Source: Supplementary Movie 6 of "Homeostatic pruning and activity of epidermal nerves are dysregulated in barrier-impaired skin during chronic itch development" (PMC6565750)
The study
The authors image the ear skin of living, anaesthetised mice to examine how sensory nerve endings in the epidermis are positioned relative to keratinocyte tight junctions, in normal skin and in a mouse model of barrier-impaired, itchy skin.

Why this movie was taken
It is a close-up of normal (control) epidermis, in a mouse carrying both Nav1.8-tdTomato and ZO-1-Venus. Red is tdTomato in Nav1.8-lineage sensory nerve fibres, which include virtually all epidermal nerves. Green is ZO-1 fused to Venus, which labels tight junctions; these outline keratinocytes as polygons in the granular layer. Three panels show the same volume: merge (left), ZO-1-Venus alone (middle), Nav1.8-tdTomato alone (right). The white box is the frame of the 3D rendering. Intravital confocal stacks, projection depth 13.5 µm, about 6 min between frames, printed clock (h:mm:ss) from 0:00:00 to 3:12:00. Scale bar 5 µm.

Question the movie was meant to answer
How do the nerve fibres and the ZO-1-labelled junctions each behave over time in normal epidermis, and is there any relation between them in place or timing?

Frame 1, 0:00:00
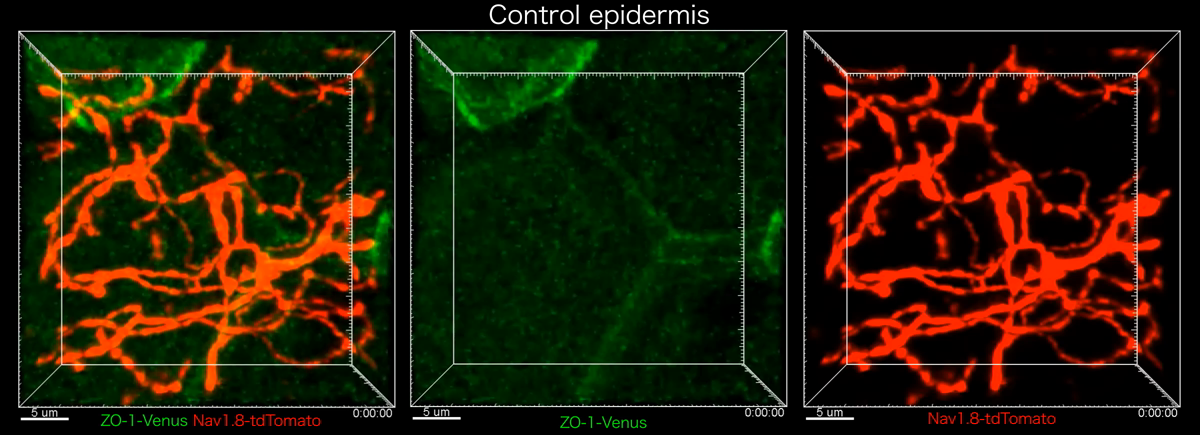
Sensory endings share this patch of ear epidermis with the keratinocytes that seal it. In the granular layer, keratinocytes join through belts of tight junction, where ZO-1 links membrane claudins and occludin to actin. Other work shows that these cells are constantly replaced from below, with a new junction built under the old one before the upper cell cornifies, so the seal is never opened. Nav1.8-lineage fibres, mostly nociceptors and itch fibres, end freely among the living keratinocytes, normally beneath that seal. The movie asks whether endings grow, retract or are pruned as junctions turn over above them.

At the start, the fibres form a dense arbor of thick trunks, thin beaded branches and blunt tips, several of them passing beneath or across the area of a single keratinocyte. ZO-1 faintly outlines large, flat cells whose borders meet at a three-cell corner. One border leaving that corner is doubled, possibly an old and a new junction at different depths. A neighbouring cell carries far more ZO-1 at its edge and across its face, perhaps because it is at another stage of differentiation. Nerves overlap both borders and cell interiors, but this projection through 13.5 µm cannot show contact or which lies higher. The isolated tdTomato segments could be cut fibres or branches linked by processes too dim to see.

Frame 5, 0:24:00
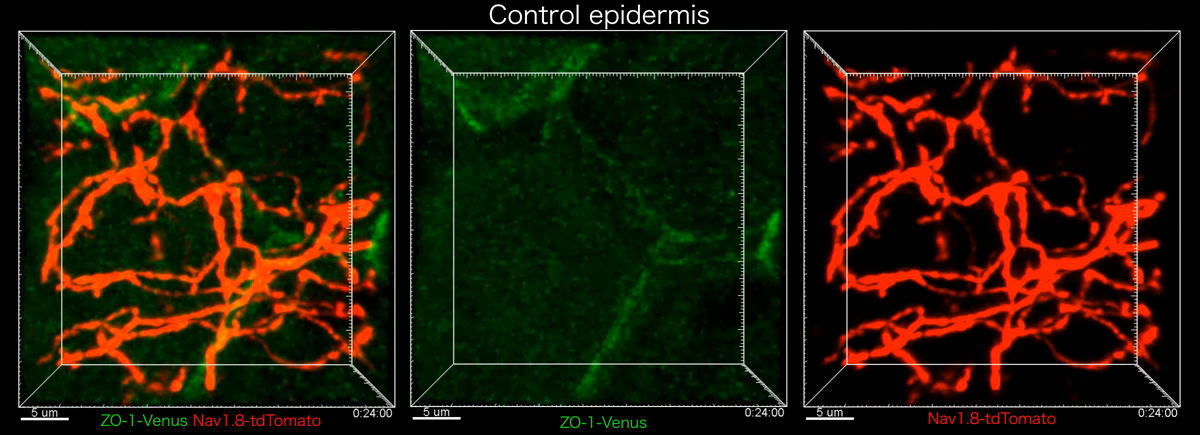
The keratinocytes change their junctions faster than the nerve changes its layout. The ZO-1-rich cell loses much of its signal, from both face and edge, in steps over 24 minutes, while one border leaving the three-cell corner gains ZO-1 and becomes a clearer band. Opposite changes in neighbouring cells argue against bleaching alone. The fading cell may be dismantling its junctions as it cornifies, and the strengthening border may be recruiting ZO-1 to a maturing junction, though a slight shift in depth could mimic either. The doubled border persists, without visible replacement of one line by the other.

The main nerve trunks hold their positions, so the arbor is stable overall, with remodelling confined to fine branches. A thin curved branch beneath the large cell dims progressively, and a link between a trunk and an upper loop thins. Both could be withdrawing or moving in depth; neither shows clear severing. The dimming branch lies away from the strengthening border, so nothing yet ties the two in place.

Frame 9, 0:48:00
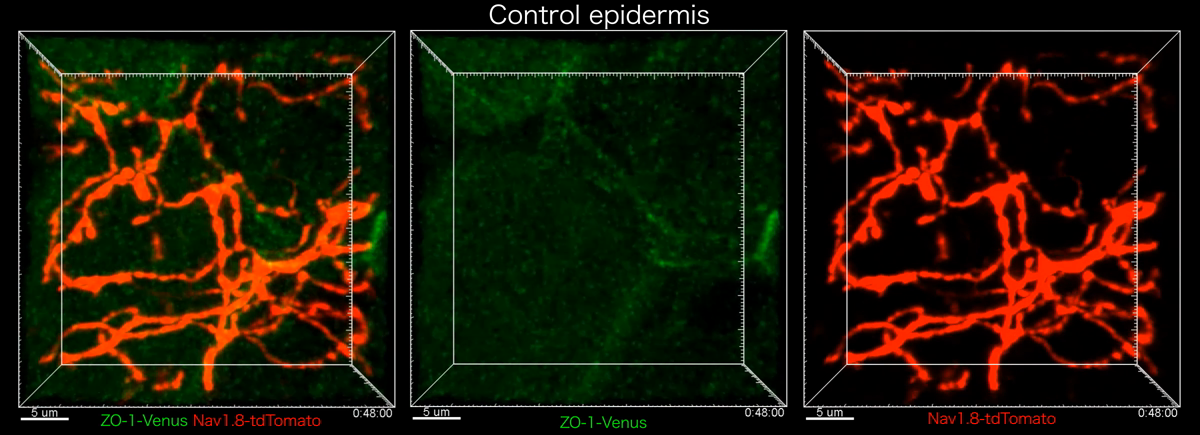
The keratinocytes complete an early step of junction replacement while the nerve loses continuity in its fine branches. In the short doubled border between the three-cell corner and the bright marginal segment, the outer of the two ZO-1 lines fades from about 0:36 and is faint by 0:48, while the inner line persists about 2.5 µm away. This fits the known epidermal sequence, in which a new junction forms beneath an old one, which then disappears edge by edge (PMC5127639). The border below the corner, which had gained ZO-1, now fades, so that gain was transient or reflected a shift in depth. The ZO-1-rich cell loses its bright edge and keeps only a diffuse face signal, while the marginal segment stays strong, arguing against uniform bleaching.

The curved nerve branch beneath the large keratinocyte has almost vanished, and the upper arc of a loop beside the three-cell corner dims. Below that arc, a beaded branch parts from its neighbour by about 0:36, and the gap is still there at 0:48. Local severing would explain this, but so would a connecting process becoming too thin or too deep to detect. One thick trunk also becomes more beaded by 0:48, too recently to call degeneration. The gap lies about 2 µm from the fading junction line in projection, a suggestive overlap that does not establish contact or cause.

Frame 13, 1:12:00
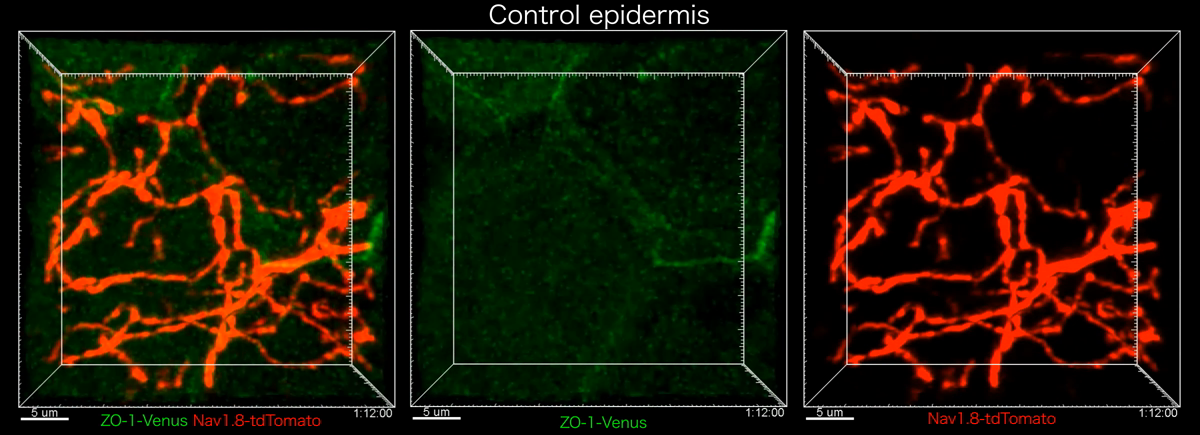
The nerve keeps its trunks and reshapes its thin branches in both directions, so this is turnover and not simply loss. Beneath the large keratinocyte, a short blunt branch becomes slender and bends, its tip moving about 2 µm by 1:12, which probably reflects exploratory growth. The upper arc of the loop beside the three-cell corner nearly disappears, and below it the gap between the two branch ends stays open while the lower piece loses its faint continuation toward the trunk, which fits pruning better than a passing change in depth. The link between the upper loop and the trunk thins. Along the arched trunk, a dim break behind a forked tip opens at 1:00, is bridged at 1:06 and opens again at 1:12, so that axon is thinning reversibly rather than being severed.

The keratinocytes finish replacing one line with the other in the short border: the inner line becomes a continuous ZO-1 line to the marginal segment from 0:54, while the outer line stays at background. The border below the corner keeps fading. Along the border that joins the three-cell corner to the ZO-1-rich cell, beaded ZO-1 now collects on the large keratinocyte's side of the existing line, mainly in its upper half, perhaps the start of a second junction. The thinning link runs along this border, but the bending branch lies well away from it, giving no consistent spatial link.

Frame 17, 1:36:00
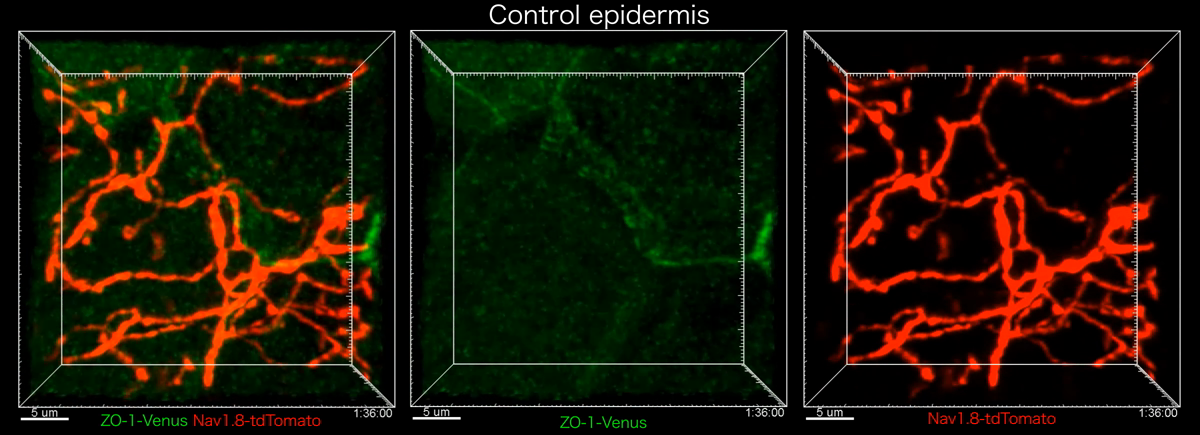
The large keratinocyte appears to be building a second junction inside its old one, and the nerve loses fine connections beside it. Along the border from the ZO-1-rich cell to the three-cell corner, the beaded ZO-1 on the large keratinocyte's side extends downward and reaches the three-cell corner by 1:36, where it runs about 2 µm inside the older line. The older line stays, so the border is now doubled and partly ladder-like. An inner polygon forming within an outer one is how epidermal junctions are known to be renewed (PMC5127639), although a shift in depth could also expose a second line. The border leaving the upper corner, beside the ZO-1-rich cell, also sharpens.

Within a small ring of fibres, a hooked spur shortens stepwise and is gone as a separate tip by 1:36, best explained by retraction or by folding against its neighbour. It lay less than 2 µm from the three-cell corner in projection. The thin link from the upper loop to the trunk's arch is faint by 1:30 and interrupted by 1:36, with the gap lying over the newly doubled stretch. One limb of the paired trunk also overlies the new line. Timing and place now make a local association plausible, but overlap in projection does not show contact or cause. The trunks hold.

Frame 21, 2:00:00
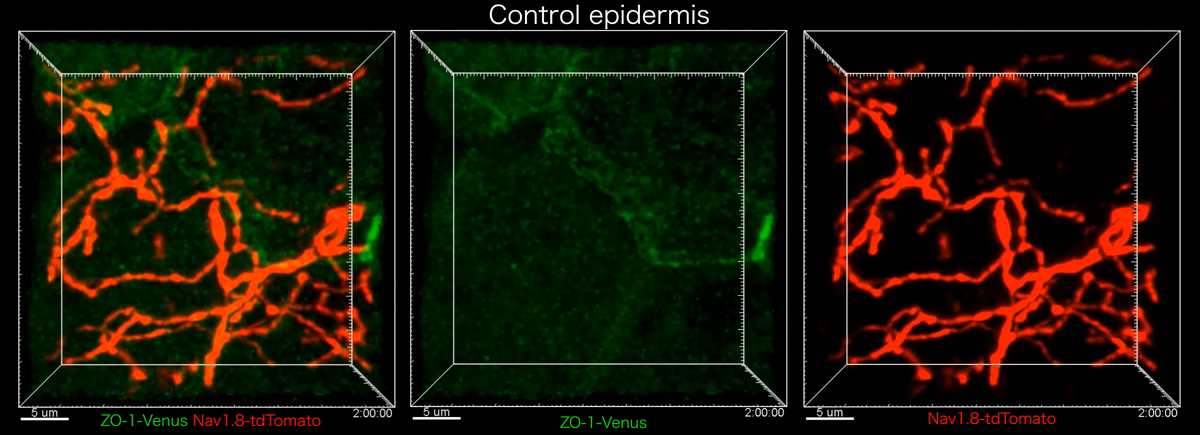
The nerve keeps its trunks while thin connections near the new junction stay cut and free tips shift back and forth. Below the upper loop, the severed link becomes more slender and its lower tip draws back a little, so the gap to the arch below does not heal. This fits retraction after local pruning. Elsewhere, the short side tip on the arched trunk is seen as a bead, a stub or a slightly longer process in successive frames, which is movement or a change in depth rather than steady loss. A short segment beside a club-shaped ending near the ZO-1-rich cell is seen clearly only at 1:36 and 1:42, so its disappearance by 2:00 cannot be counted as pruning. The slender branch beneath the large keratinocyte loses its bulbous tip and shortens by about 1 µm, so the growth I proposed at 1:12 was probably transient.

The keratinocytes hold the doubled border as two clear ZO-1 lines, joined in a small loop at the upper corner beside the ZO-1-rich cell. This favours paired belts, an older outer and a newer inner one, over scattered strands. The cut link lies within about 2 µm of these lines in projection, and a limb of the paired trunk runs along the inner one without breaking. Overlap with the new junction therefore does not by itself remove an axon at once.

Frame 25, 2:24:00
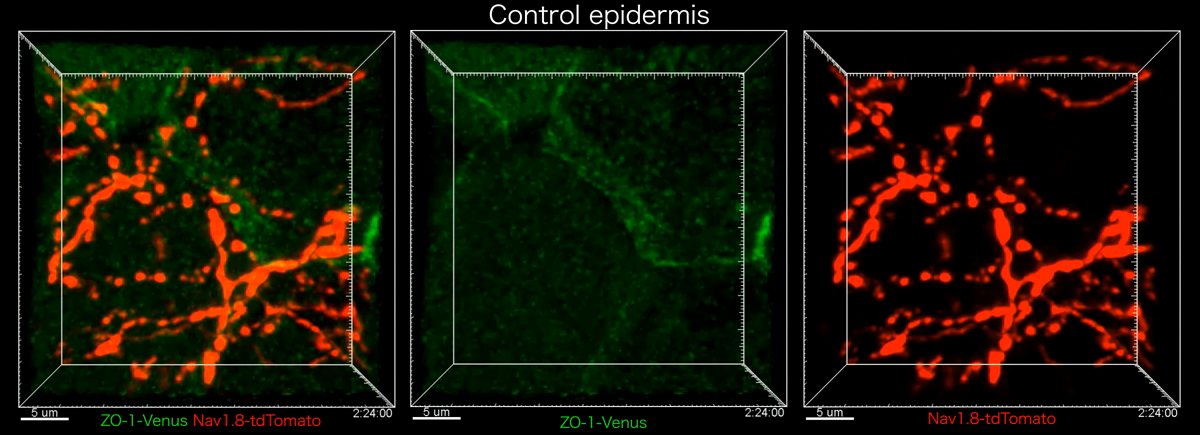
The nerve now comes apart at a branch point beside the new junction, and much of its fine arbor then beads. By 2:12 the thick trunk beneath the large keratinocyte has parted from the branch that arched off its top, leaving a blunt end 1 to 2 µm inside the inner ZO-1 line, while a branch hub on the arched trunk narrows to a hairline gap. Swellings appear by 2:18 on the side branch beneath the large keratinocyte and in the upper loop, and by 2:24 these and the arch over the new line are rows of rounded beads. The beads lie along the former paths, so the axons are breaking up or pearling in place, not retracting. In cultured sensory axons, ATP loss and then calcium entry precede such fragmentation (PMC8612704); neither is reported here.

The blunt trunk, arched trunk and thick oblique trunk stay largely continuous, as expected if the pieces beyond the cuts degenerate and the parent axons survive. The long side branch does not fit simply, because it still seemed joined to the trunk when it began to bead. The upper curved fibre also stays continuous, and a fibre near the ZO-1-rich cell lengthens by about 1 µm. In the wider recording of this same skin, axons a few cells away remain intact at these times, so uniform imaging stress is an unlikely sole cause, though local damage is not excluded. The keratinocytes keep both lines of the doubled border, with more ZO-1 between them.

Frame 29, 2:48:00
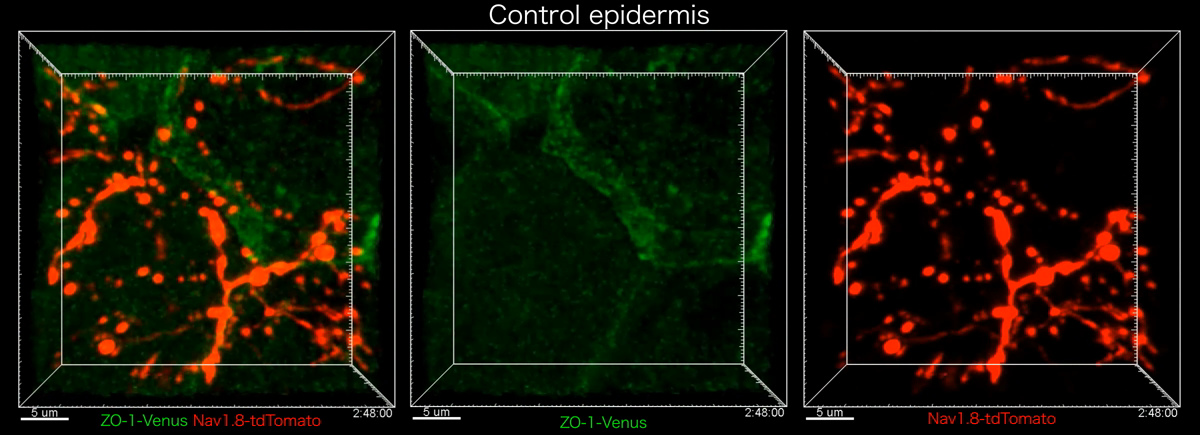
The nerve has moved from beading to fragmentation, with no recovery over 24 minutes. Row after row of swellings has rounded up in place, and some small beads have shrunk or faded, which argues against brief, reversible pearling. The process now reaches thicker axons. A side branch leaving the lower trunk recedes to a stub by 2:36, with fragments beyond it. The oblique trunk stays joined but gathers into a large swelling, and its outer end becomes round bulbs linked by narrow necks. Membrane tension acting on an axon whose cytoskeleton has failed could produce this. The lower trunk is continuous again, the trunk beneath the large keratinocyte still ends bluntly just inside the newer junction line, and the upper curved fibre is spared, so vulnerability differs between branches or axons. One fibre near the ZO-1-rich cell even lengthens by nearly 3 µm, passing among the beads of its neighbour. That looks like growth beside degeneration, although rising into the imaged depth or merging with a fragment could contribute.

The keratinocytes retain their borders while ZO-1 fills the doubled band and its lower corner, and a faint border below that corner sharpens. A bright ZO-1 spot is clearest from 2:30 to 2:42 about 2 µm from a row of beads, after they formed, so it cannot have started their breakdown. Junction remodelling thus continues gradually beside abrupt nerve breakdown. Fragmentation extends well beyond these borders, so the overlap in place and time does not establish a trigger for all of it.

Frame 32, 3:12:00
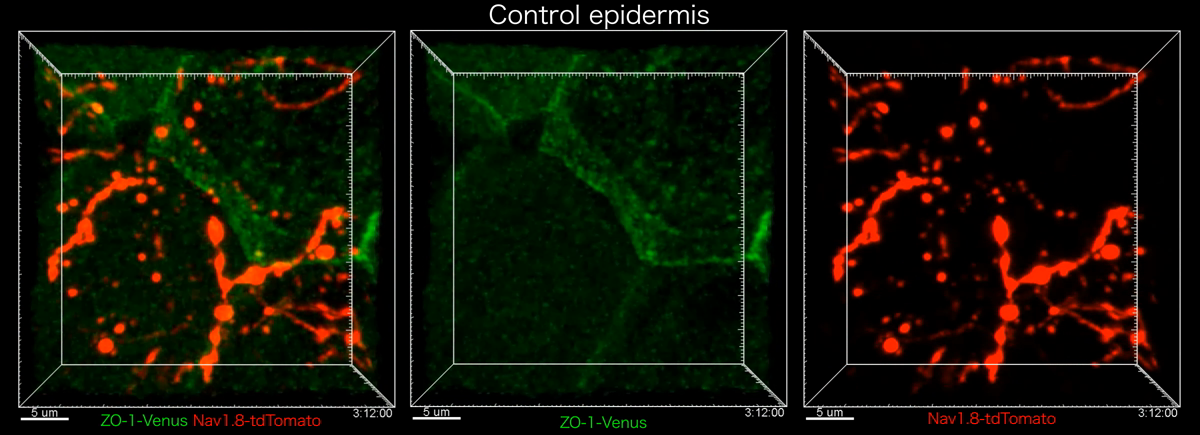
The nerve is now clearing its smallest remnants while the breakdown moves further into the main axon. A row of fine beads beneath the large keratinocyte shrinks and disappears by 3:12, and other small beads near the doubled border dim. Large beads persist in place, so the debris is probably breaking up locally or being engulfed, which this movie cannot show. In adult zebrafish epidermis, Langerhans cells rather than keratinocytes take up most axon debris (PMC10110399). Below its branch point, the lower trunk narrows into swellings joined by thin necks by 3:00, so its recovery, which I noted at 2:48, did not last. The arched trunk and upper curved fibre remain continuous, so loss is still selective. The fibre that had lengthened near the ZO-1-rich cell reaches a large bead left by its neighbour by 3:00 and keeps most of that length at 3:12, though this part could include the old fragment.

The keratinocytes hold the replaced border to the marginal segment as one strong inner ZO-1 line, with only a faint trace of the outer one. Along the longer doubled border both lines persist and ZO-1 fills the space between them, so replacement has not been completed there. Fragments of the arch lie over this band and the blunt trunk ends beside it. Nerve breakdown thus overlaps the forming junction in time and partly in place, but its wider spread leaves cause unproven.

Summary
Nav1.8-lineage endings branch among keratinocytes whose ZO-1 belts seal the granular layer. Until about 2:00 the nerve keeps its trunks while fine branches change: a curved branch fades by 0:48, a hooked spur is lost and the link between the upper loop and the arch is interrupted by 1:36, and one slender branch extends and then shortens. tdTomato dims over the recording, so the fading of the weakest branches may be exaggerated. By 2:12 a thick trunk parts from its arch beside the newer junction line. Beading begins by 2:18, many branches are rows of beads by 2:24, and small beads have cleared by 3:12. Several trunks and the upper curved fibre survive, and one fibre lengthens.

The keratinocytes replace junctions edge by edge. A ZO-1-rich cell loses its bright edge by 0:48. In the short border to the marginal segment, the outer of two lines fades by 0:48 and the inner one persists and strengthens. Along the large keratinocyte, a second line forms about 2 µm inside the old one, reaching the three-cell corner by 1:36, and ZO-1 then fills the space between them. A change in depth could contribute. The cell layout persists throughout.

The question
The movie answers this partly. It shows a new ZO-1 line forming beside an old one (about 0:54 to 1:36), and nerve connections failing close to it: a thin link at 1:36, a thick trunk's branch point by 2:12, and the arch lying over the line by 2:24. This order and place fit pruning where fibres meet a newly forming junction. However, other branches fragment away from labelled borders, and one limb overlay the new line for about 40 minutes before breaking. A projection of one field cannot establish contact, relative depth or cause. Axons a few cells away stay intact in the wider recording of the same skin, which argues against uniform imaging stress but not against local damage.

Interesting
1. A trunk detaches from its arch just before the arch and many other branches bead, while the trunk survives as a blunt stump. The order is clear; whether the cut caused the degeneration is a guess, because the long side branch beaded while apparently still joined. Axonal calcium imaging, SARM1-deficient nerves and reduced laser dose would help separate programmed degeneration from photodamage.

2. Near the ZO-1-rich cell, one fibre lengthens by about 4 to 5 µm from 2:00 to 3:00 while its neighbour fragments. The lengthening is clear, but growth is only moderately supported, because the fibre may rise into the imaged depth or merge with a bead. It could belong to another axon. Sparse multicolour labelling and depth-resolved tracing would test this.

3. ZO-1 fills the space between the paired lines after both are in place, as though marking a sloping membrane between an outer and an inner belt. The band is clear and its identity moderately supported by known double polygons in this tissue (PMC5127639). A small dark patch beside the upper corner is present from the start and only becomes better outlined. Depth-resolved imaging with a membrane marker, plus a barrier tracer, would test which line seals.

